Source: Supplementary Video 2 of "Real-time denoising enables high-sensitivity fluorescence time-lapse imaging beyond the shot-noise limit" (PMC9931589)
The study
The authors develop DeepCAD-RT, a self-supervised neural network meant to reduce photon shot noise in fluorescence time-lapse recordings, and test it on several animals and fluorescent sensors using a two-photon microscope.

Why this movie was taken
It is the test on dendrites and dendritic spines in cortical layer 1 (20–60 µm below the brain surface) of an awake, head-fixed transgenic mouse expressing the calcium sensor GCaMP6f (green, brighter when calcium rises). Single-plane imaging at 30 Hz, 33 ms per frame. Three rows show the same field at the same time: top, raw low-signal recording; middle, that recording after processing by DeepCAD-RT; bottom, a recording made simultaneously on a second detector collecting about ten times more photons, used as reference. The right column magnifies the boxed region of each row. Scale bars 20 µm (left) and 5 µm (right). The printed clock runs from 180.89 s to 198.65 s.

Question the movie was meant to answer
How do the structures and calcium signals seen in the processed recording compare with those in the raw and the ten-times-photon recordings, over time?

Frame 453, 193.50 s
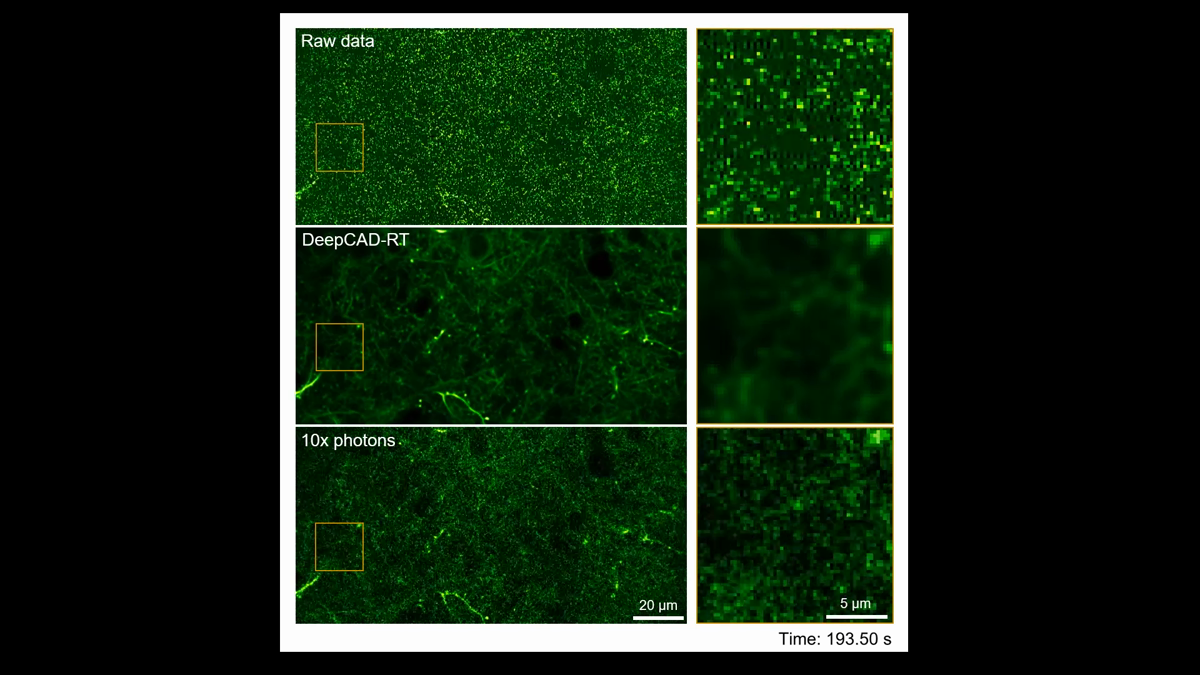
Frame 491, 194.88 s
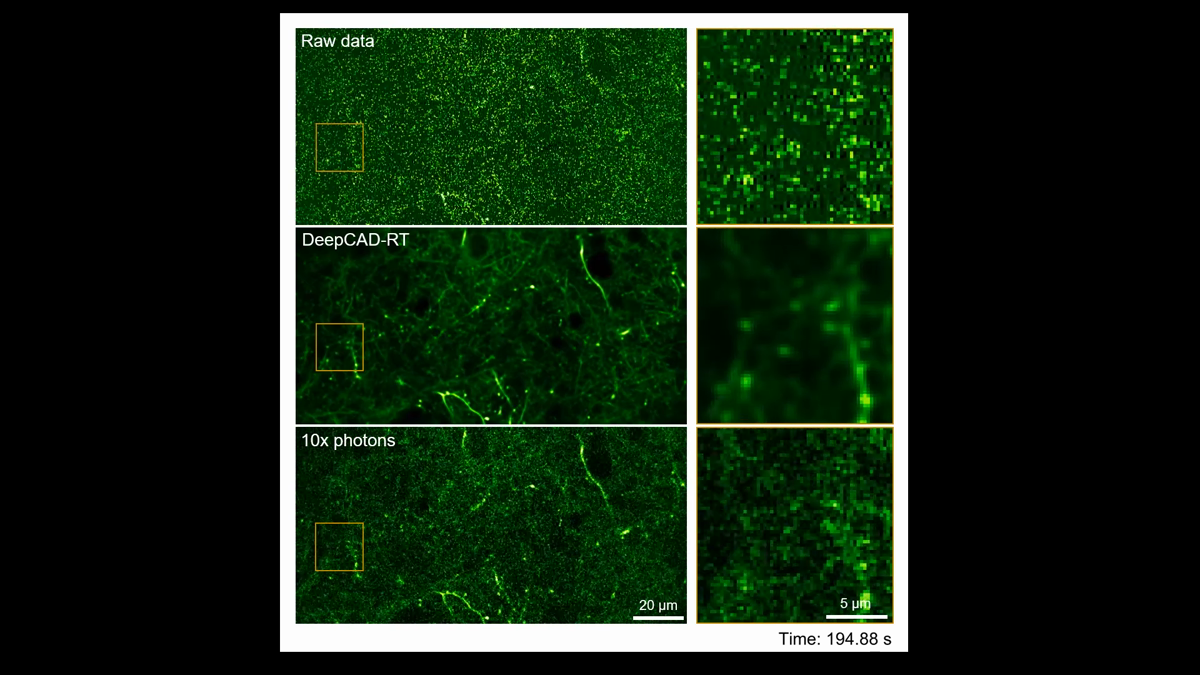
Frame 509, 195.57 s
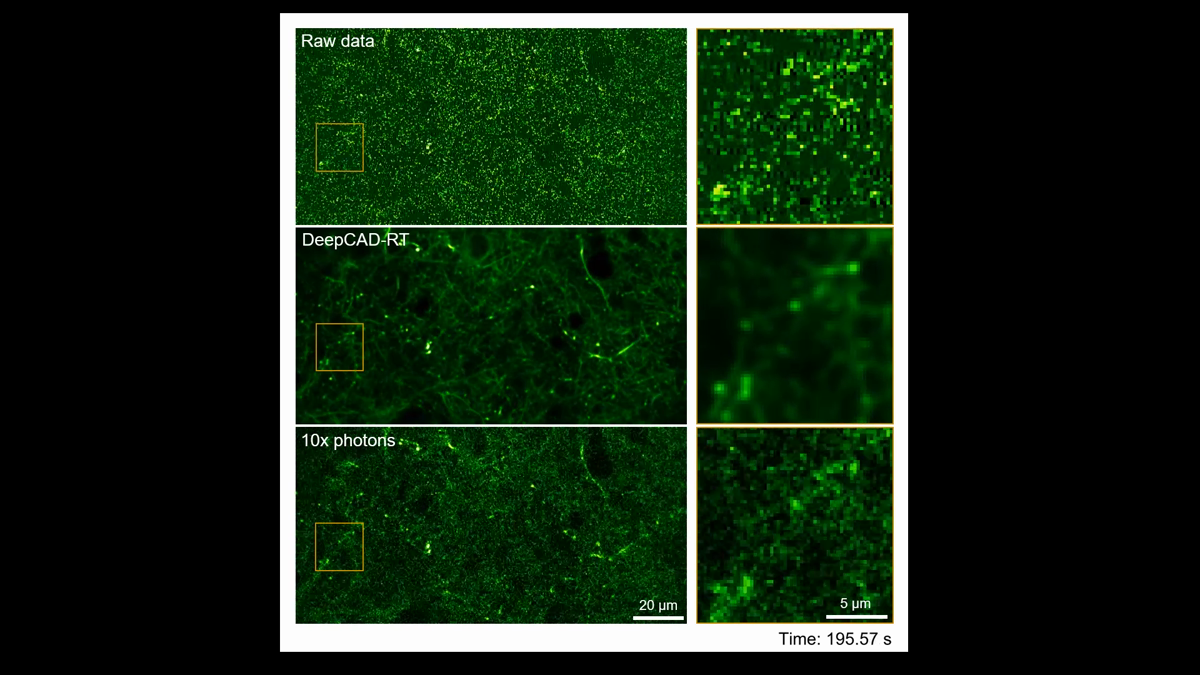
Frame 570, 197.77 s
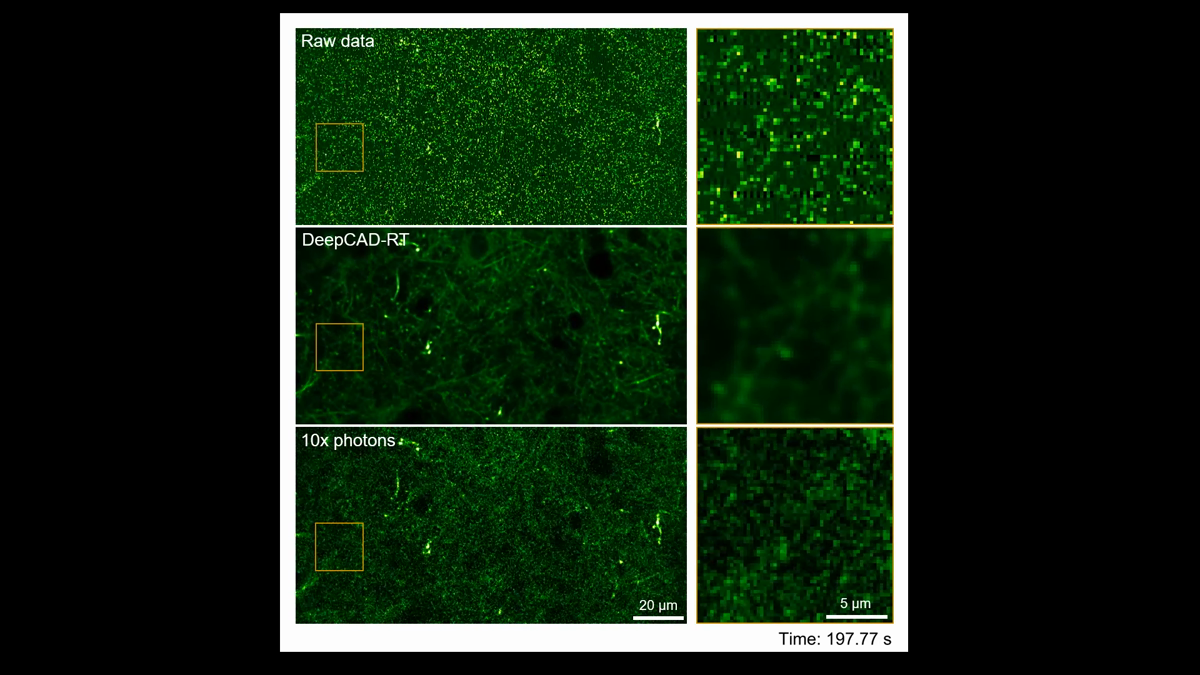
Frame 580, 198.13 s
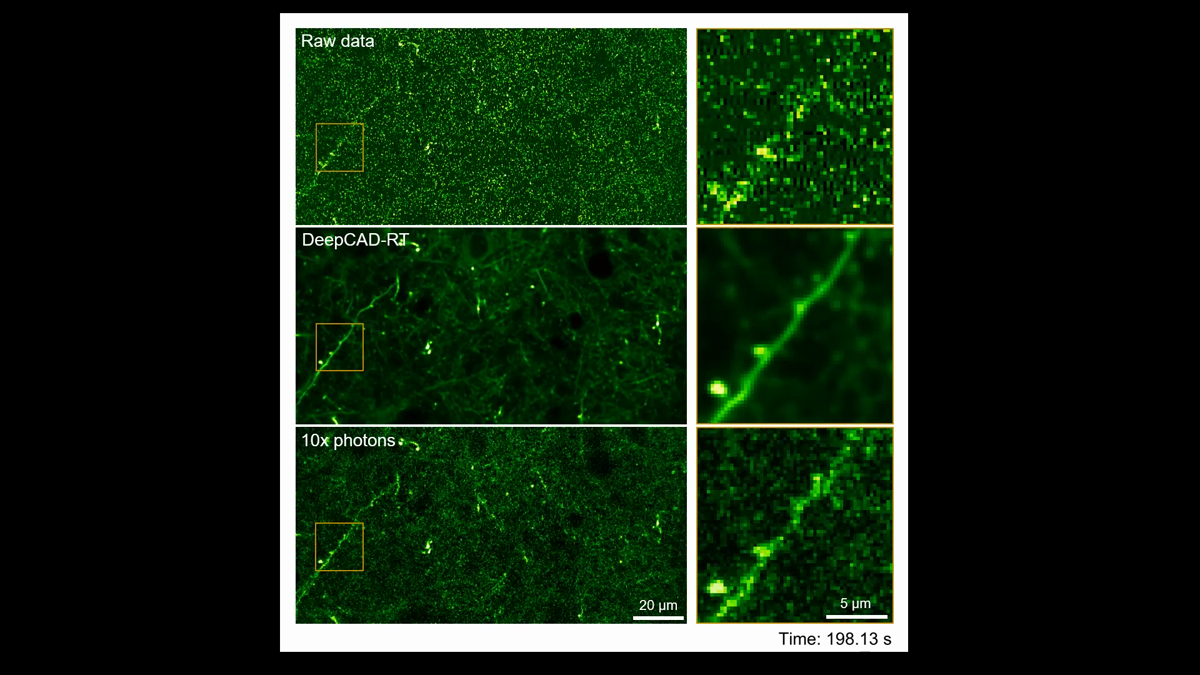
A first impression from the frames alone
The large head lights again without its dendrite, in a second isolated event near 195.6 s. Seen: at 195.57-195.63 s a rounded punctum lights in the processed box at the position of the large head seen at 183.02 and 198.13 s, while the 70 µm shaft stays dark. Raw has a cluster of bright pixels there and the reference shows patchy signal. The notes called it an anonymous bouton or spine. With the near-solitary rise at about 184.75 s, this would be a second compartmentalised event at one site. Established: NMDA-receptor calcium can stay within a single spine. Inference: this head receives synaptic input between branch spikes, or it is a bouton of another cell. A neighbouring elongated segment lights at the same time, so spill-over from another neurite is possible.

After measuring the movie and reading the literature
Spine head's "solo" flash has faint dendrite signal
A round spot beside a mouse brain dendrite really does brighten once near 195.6 s where the large spine-like head lies, but averaging along the branch shows the dendrite brightening faintly at the same moment, so the flash is not shown to be confined to that head.

First, the test that went against my reading: if the whole branch was active near 195.6 s, its other spines should brighten. Of four other bright spots on or beside the branch, none exceeded its quiet range in the reference and one did marginally in raw. Tests that cannot be run here: tracing the head's neck to this shaft, a soma recording, or a drug. This is one head and one event.

The spot is real. In the ten-times-photon recording it sits within about 1.5 zoom pixels of the head, whose width is 10-14 pixels, without lateral field movement. Raw and reference recordings come from separate detectors and both peak at frame 508.

The claim that fails is the dark dendrite. Single frames and the processed row show no shaft. Averaged along its upper length, the shaft has its largest transient of frames 255-570 at frame 511 in both detectors: 7.5 against a next-highest 4.2 in the reference, 3.8 against 1.9 in raw. It is a narrow ridge, matched by 3 of 590 random placements for frames 508-511, a window chosen after seeing the trace. Four of five segments exceed their quiet maxima in the reference, but only one of five in raw. The processed row under-renders it. The earlier 'near-solitary' rise at 184.75 s also had clear shaft signal.

Whether the head exceeds what the shaft predicts is undecided. A linear fit predicts 32.5 against 38.5 observed, with scatter of 16; a kinetic fit predicts only 9. The head brightens before the shaft, outlasts it, and is 8 times the shaft rise here against 3-5 in earlier events. Opposite detectors correlate at 0.62 and 0.23 over frames 490-570, but not in 255-490.

So a weak shaft event accompanies the peak (seen); that it drives the head signal is inferred, about 45%. Superposed neurites are the main rival: two pass within about a head width, nine puncta light nearby around frame 500, and axial resolution is 3.5 µm. Head-restricted input remains possible, about 22%.

The source paper's figures that show this experiment, Fig. 2a,b, do not cover this moment, nor do the supplementary captions. Single-spine activity and its rarity in behaving mice are published (PMC6821494), as is shaft subtraction (PMC11021036). No new biology is left. The lesson is practical: check a 'silent' shaft by averaging along the branch in the original data.

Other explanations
1. Another neurite or bouton superposed on the head, ~30%. For: other neurites run within about one head width at 493-499 and 353-363; a punctum ~3 px away lights with the second neurite (processed, 353-363, at 20.5, 157.8); nine puncta light in the box around frame 500 against 0-2 in most windows; the head trace co-varies with the adjacent segment (reference r 0.66, 500-575); the paper's axial resolution is 3.50 µm, so overlap in depth is possible. Against: the centroid is nearer the head than the neurite-2 punctum; the head peaks at 508 while the beads lit at 493-504 decay. May explain the pre-shaft portion.
2. Head-restricted synaptic calcium, alone or on top of the weak shaft event, ~22%. For: early start, long tail, other spots silent. Against: the shaft is active at the peak; no excess over the linear fit; spine identity unproven.
3. Noise, denoiser invention or focus change, ~3%. Against: two detectors agree and lateral motion is excluded; axial motion was not directly tested.

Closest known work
Nearest: PMC6821494 (opened in part): pyramidal neurons in behaving mice; activity restricted to single spines occurs, isolated dendritic events are rare, most are global, and it says signal-to-noise could limit detection of local events. Same: the question and the caution. Differs: 1,625 L2/3 spines with a soma reference, against one head here. PMC11021036 (opened in part): AUTOTUNE, subtracts a scaled long-shaft signal from spines, warns of over- and under-subtraction. PMC12552699 (opened in part): says adjacency-based denoisers need high-resolution imaging to prevent over-smoothing; other recordings. PMC3777791 could not be opened. PMC6664352 not opened (abstract only). Left as new: no biology; only the example of a weak shaft transient under-rendered in this movie.

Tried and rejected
In-box shaft ROI: contaminated by crossing neurites. First in-box ridge test looked negative (y 100-125: processed 1.5, raw 1.2; reference 10.9 against 3.2±2.8); the longer out-of-box average overturned it, though y 112-122 stays within its quiet range in all three rows. Lower shaft: too noisy (SD 7-11). Parallel-line control at -15 px exceeded the shaft in the reference (8.1 vs 5.1) and one at +21 px in raw (5.3 vs 3.6), so random placements and time controls were added; over 505-511 rather than 508-511, 1.7% of placements match, and 508-511 was chosen after seeing the trace. Kinetic regression: model dependent. Other-heads test: came out against a uniform branch event. Lateral drift rejected.

